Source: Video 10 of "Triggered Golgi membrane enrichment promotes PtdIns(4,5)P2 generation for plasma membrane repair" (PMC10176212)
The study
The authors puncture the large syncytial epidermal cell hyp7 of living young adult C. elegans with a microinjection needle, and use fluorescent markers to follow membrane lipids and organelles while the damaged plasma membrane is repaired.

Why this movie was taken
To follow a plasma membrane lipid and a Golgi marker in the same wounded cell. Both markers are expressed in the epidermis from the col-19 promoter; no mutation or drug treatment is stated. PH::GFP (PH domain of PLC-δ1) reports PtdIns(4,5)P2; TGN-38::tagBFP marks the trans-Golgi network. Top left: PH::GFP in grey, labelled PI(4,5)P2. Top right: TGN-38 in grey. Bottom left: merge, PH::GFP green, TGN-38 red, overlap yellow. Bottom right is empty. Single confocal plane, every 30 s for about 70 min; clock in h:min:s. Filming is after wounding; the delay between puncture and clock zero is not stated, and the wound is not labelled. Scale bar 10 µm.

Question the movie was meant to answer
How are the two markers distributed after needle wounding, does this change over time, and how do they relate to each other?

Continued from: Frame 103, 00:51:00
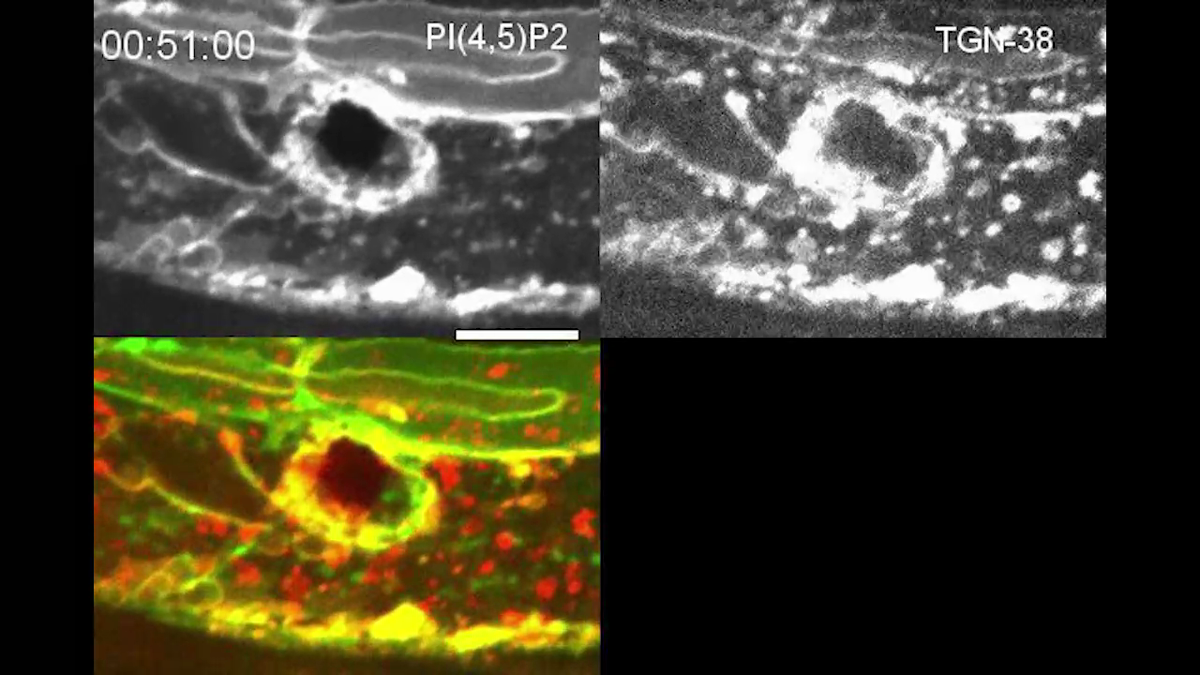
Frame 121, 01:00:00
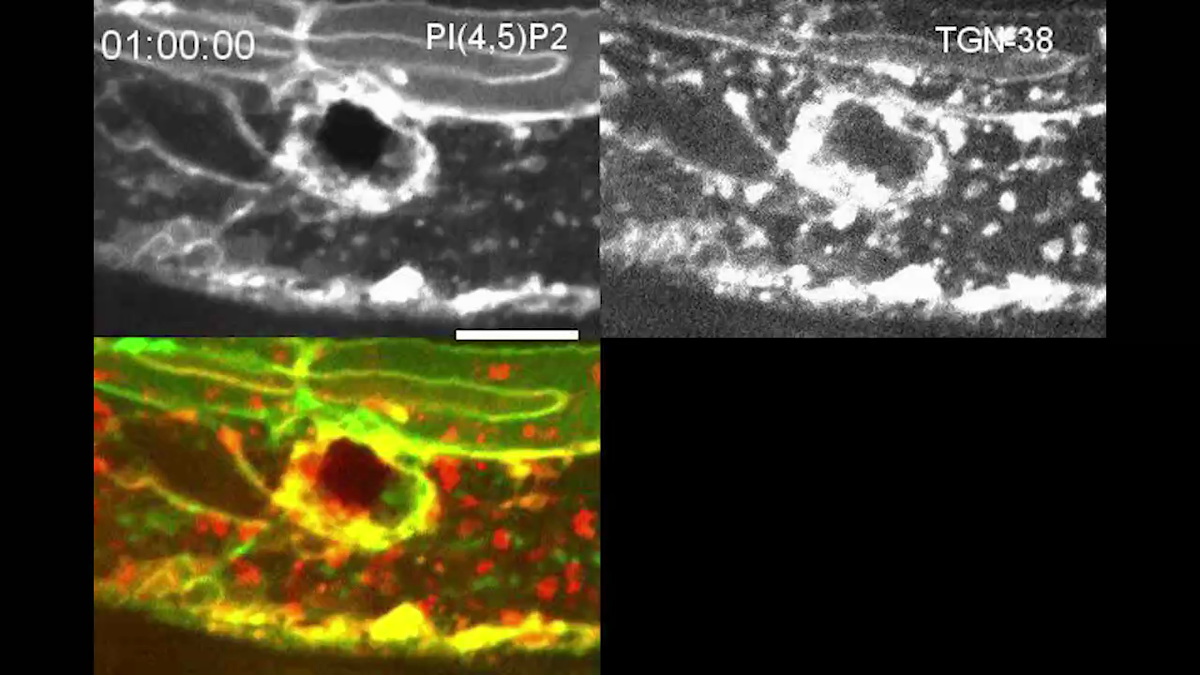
The cell's mixed ring is near a plateau: neither the PtdIns(4,5)P2-free area nor the overall TGN-38 level of the border changes appreciably. The exception is one stretch of the collar facing the lateral edge, where PH::GFP brightens strongly while it falls just beside it and TGN-38 gains a little, so membrane is being rearranged along the collar more than added to it. Toward the far flank, the inner band stays mainly PH::GFP, now with a rounded PH::GFP structure and a faint TGN-38 patch, so mixing is still partial. Local fusion or clustering of vesicles could produce this, though a single plane cannot show whether they reach the surface.

Just outside the collar, the marker-poor compartment persists, and its thin TGN-38-bearing border strengthens late in the interval beside the round cluster. It is probably an endosome exchanging membrane with its Golgi-marked neighbours.

Away from the wound, the ring-shaped TGN-38 cluster becomes solid about midway and stays so, though it is close to the brightest level displayed, while another cluster fades in place. Golgi or endosomal elements may be remodelling or turning in the plane; neither moves to the wound, so neither visibly supplies it.

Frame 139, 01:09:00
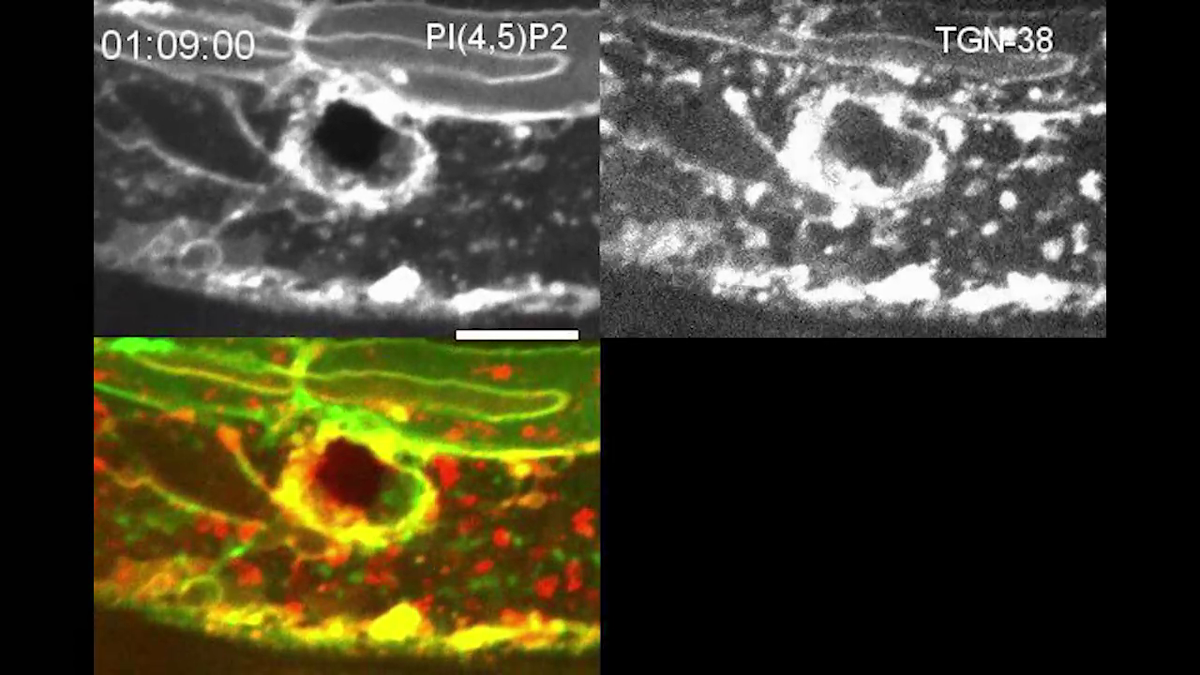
The cell maintains a lasting mixed ring of PtdIns(4,5)P2 and trans-Golgi-marked membrane around a PH::GFP-free area whose size and outline no longer change. On the flank adjoining the side that faces the lateral edge, the innermost part of the TGN-38 band becomes fainter and more diffuse while the rest of the band keeps its brightness, so recruitment has stopped there or membrane is loosening. The inner band near the far flank still carries mainly PH::GFP, so the two pools remain incompletely mixed after about 70 min.

Just outside the collar, the marker-poor compartment that has been there since about 29 min gains a sharper TGN-38-bearing border beside the persistent round cluster. That long life favours a membrane-bounded compartment, such as a swollen endosome or a fold of surface membrane, over a passing gap between organelles, and shows that exchange of membrane continues behind the rim. The PH::GFP rings at the lateral edge also persist.

Distant TGN-38 clusters mostly stay put. Overall, the movie supports slow, local recruitment of Golgi-marked membrane that lags the PtdIns(4,5)P2 build-up, but it shows neither membrane fusion nor resealing. A marker-free area in one plane is not proof of an open hole either.

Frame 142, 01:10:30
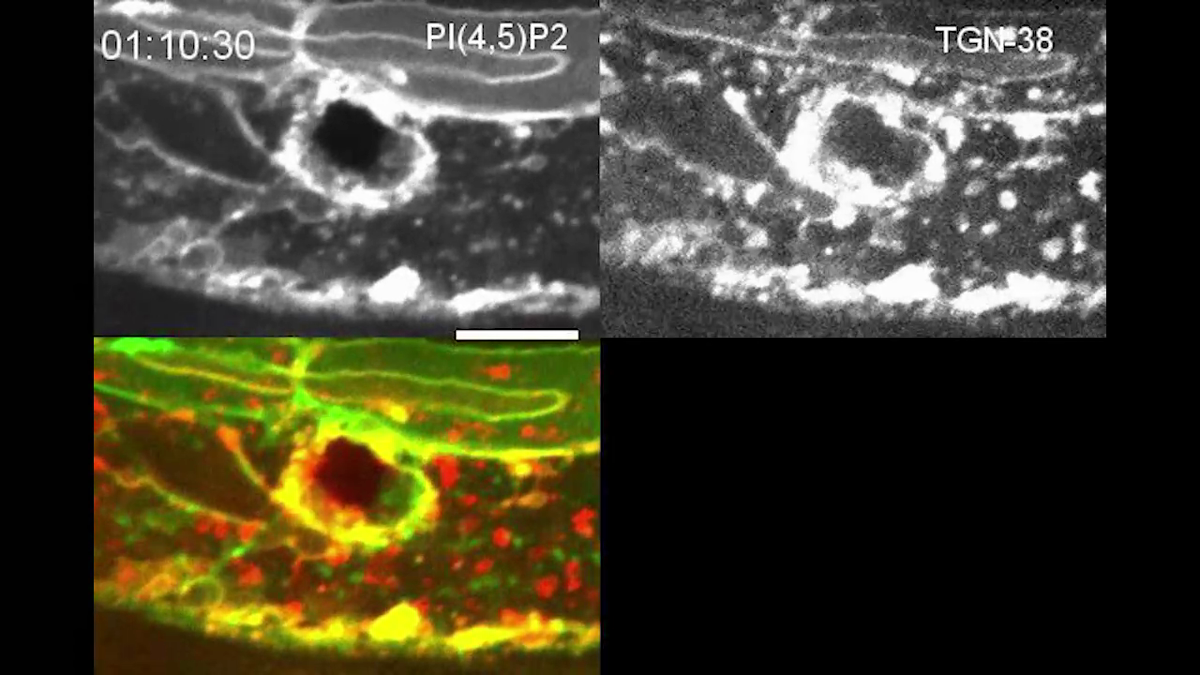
The wound border is at a near-steady state: over these 90 s the PtdIns(4,5)P2-free area keeps its size and outline, and the mixed ring of PH::GFP and TGN-38 stays in place. The inner band near the far flank still carries PH::GFP with little TGN-38, so the two membrane pools are not mixing measurably on this timescale. The diffuse inner face of the TGN-38 band and the thinly outlined compartment beside the round cluster both persist, so neither was momentary noise. Distant clusters only jitter in place, giving no sign of supply from afar.

Such stability suggests that recruitment has ended or that delivery and retrieval now balance; without photobleaching, the movie cannot tell these apart. Nor does it show whether the membrane is sealed. The cytoplasm beside the area stays full of organelles, so leakage cannot be gross, yet in other work on large wounds in this cell, dye entry was detectable in animals stained 10 min to 3 h after wounding and rare only by 6 h (PMC13762749). Partial leakiness at this point would therefore not be surprising.

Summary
The syncytial epidermal cell hyp7 surrounded a presumed wound with PtdIns(4,5)P2-rich membrane, and more slowly with trans-Golgi-marked membrane. At clock zero, an oval about 10 by 7 µm (53 µm²) excluded both markers, and PH::GFP lined its rim unevenly. By 25 min, a fainter PH::GFP band had spread inward, cutting its marker-free area steadily to 29 µm² (about 7.5 µm wide), and PH::GFP had thickened into a collar. TGN-38 rose modestly at the border in the same first minutes and was plain by 16 min. At 26 min the tissue shifted through the focal plane, so the further drop to 23 µm² by 28 min may be partly a new slice. The area then settled near 21 µm². TGN-38 kept building up, forming a dense, nearly complete ring by 42–51 min that persisted to 70:30.

In other cells, vesicle fusion, endocytosis and actin remodelling help repair membrane, and PtdIns(4,5)P2 supports all three. Here, PtdIns(4,5)P2-rich membrane probably organises the border, and nearby Golgi or endosomal membrane joins it. The movie shows accumulation, but not fusion, Golgi function or resealing. In other work, large wounds in this cell regain their barrier only over hours (PMC13762749).

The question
Partly answered. Both markers concentrate around the presumed wound, with overlapping but different timing and position. PH::GFP partly lines the rim at 00:00:00 and forms a collar and inner band by 25:00, when TGN-38 is raised but patchy. TGN-38 thickens by 33:00 and makes a dense ring overlapping much of the collar by 51:00, then plateaus to 01:10:30. The inner band toward the far flank stays mainly PH::GFP, and most cytoplasmic puncta remain separate, so overlap is local and incomplete. In the same study's other movies, unwounded epidermis shows no such oval or collar, and a different Golgi marker, MANS-2, also forms a ring around a needle wound, which supports a wound response. The missing pre-wound frame, single plane, mid-movie shift and partly saturated signal leave initial recruitment, true co-residence on one membrane and membrane source unresolved.

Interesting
1. The inner band gains PH::GFP before TGN-38 and stays TGN-38-poor near the far flank. It could be Golgi-independent surface membrane, or membrane from which TGN-38 is retrieved. The lag inside the rim is fairly certain, its cause is not. Z-stacks with a second plasma membrane marker, and blocking secretion or retrieval, would test this.

2. The cytoplasm between wound and lateral edge (the side away from the probable seam) holds many bright clusters of both markers at clock zero, but by 25 min has lost about a third of its signal, more than cytoplasm farther along the cell. Local membrane may feed the ring, although I saw no mass migration. Confidence is low, as focus or bleaching could contribute. Photoconverting nearby Golgi clusters and tracking them in volume would test it.

3. PH::GFP-lined rings about 2 µm across become clear at the lateral edge, away from the wound, in the first minutes, and two of them carry TGN-38. They may be swollen endosomes handling internalised membrane. The rings are clear, their identity and link to wounding are not. RAB-5 or RAB-7 markers, dye uptake and unwounded controls would help.

